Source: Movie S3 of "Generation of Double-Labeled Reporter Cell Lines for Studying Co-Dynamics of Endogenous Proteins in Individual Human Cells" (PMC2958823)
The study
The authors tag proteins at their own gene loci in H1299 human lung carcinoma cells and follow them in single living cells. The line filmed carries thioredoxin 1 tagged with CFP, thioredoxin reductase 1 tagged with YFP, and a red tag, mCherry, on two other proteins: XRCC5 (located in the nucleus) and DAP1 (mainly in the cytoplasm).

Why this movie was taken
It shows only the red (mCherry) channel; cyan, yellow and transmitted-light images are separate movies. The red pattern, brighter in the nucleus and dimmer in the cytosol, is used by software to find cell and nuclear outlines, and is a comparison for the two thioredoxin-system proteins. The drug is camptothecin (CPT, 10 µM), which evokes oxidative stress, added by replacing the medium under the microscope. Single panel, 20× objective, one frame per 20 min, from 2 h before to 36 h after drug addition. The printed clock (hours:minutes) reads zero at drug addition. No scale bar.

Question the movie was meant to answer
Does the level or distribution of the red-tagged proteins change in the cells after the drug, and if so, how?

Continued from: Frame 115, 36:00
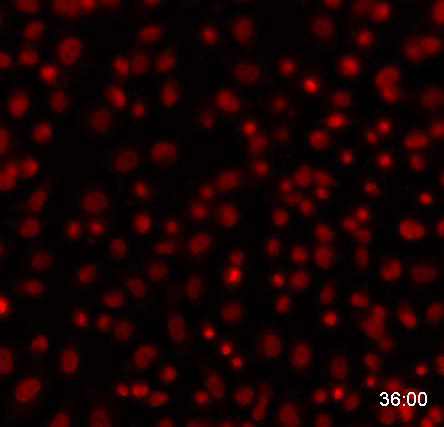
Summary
H1299 cells import tagged Ku80 (XRCC5) into the nucleus, while the weaker cytosolic signal is probably mostly DAP1. Before the drug (-02:00 to 00:00), cells cycled actively: pools mixed in rounded mitotic cells, then daughters regained nuclear signal within about 20 min. By 00:20 cells across the field had contracted, probably from the medium change, and they partly recovered by 01:00. Cells already near mitosis still divided, the last clear division ending at 04:20. No clear division was seen again until one cell rounded at about 33:00, stayed mixed for well over an hour and re-formed several irregular nuclei, suggesting faulty division or slippage. This fits camptothecin-induced breaks activating a G2 checkpoint, or an S-phase stall; the marker cannot separate these. The blocked cells spread evenly by 14:20 while their movement faded, from about a third of a nuclear diameter per 20 min before the drug to about a tenth at 10:00 and a twentieth or less after 20 h. From about 25:20, scattered nuclei shrank into intense bodies. In the companion transmitted-light movie about one nucleus in ten lay in a rounded or blebbing cell at 26:20, three in ten at 31:20 and half at 36:00, probably through apoptosis. Many broad nuclei remained.

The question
Distribution stays mainly nuclear throughout, with no mass relocation; the pools mix only in mitotic cells, and signal concentrates where nuclei compact. Level falls gradually. It is steady to about 06:40. In tracked cells, the nucleus then loses about a fifth, and the surrounding cytosol about a third, of its 06:00 brightness by 14:20; by 26:20 the losses are about a third and nearly half. Nuclear-to-cytosolic contrast therefore rises, mostly before 15 h. Broader nuclei and thinner cytosol explain part of this: the yellow signal in the same surrounding cytosol also halves, whereas the cyan one does not. Whole-field red signal also drops by about a third between 06:00 and 36:00 while the number of nuclei hardly changes, so spreading is not the whole cause. Bleaching or loss of protein could add to it, and without an untreated control the fall cannot be assigned to camptothecin or to one of the two proteins.

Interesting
First, cells gradually lose motility as well as mitosis, and continue slowing after division stops. The slowing is clear; the cause is not, since filling of open space also limits movement. Test with untreated and vehicle-changed cultures plated at matched final density, and with sparse cells in camptothecin.

Second, cells of one line meet different fates: at 36:00 condensed bodies lie beside broad, intact nuclei. Cell-cycle stage is a tempting explanation, but earlier work on H1299 cells in camptothecin found that death or survival did not follow cell-cycle differences; it correlated instead with proteins that rose in some cells and fell in others (PMC5341406). Test by tagging such a protein with a caspase sensor in this line and tracking each cell from before the drug.

Third, nuclei gain small, round, dark spots that are deeper by 10:00 to 12:00 than before the drug. These are probably nucleoli compacting as camptothecin blocks rRNA synthesis. I am moderately sure of nucleoli, which transmitted light also shows as compact dark dots, less so of the cause, since flattening and focus also matter. Test with fibrillarin labelling and nascent rRNA measurement, with and without drug.

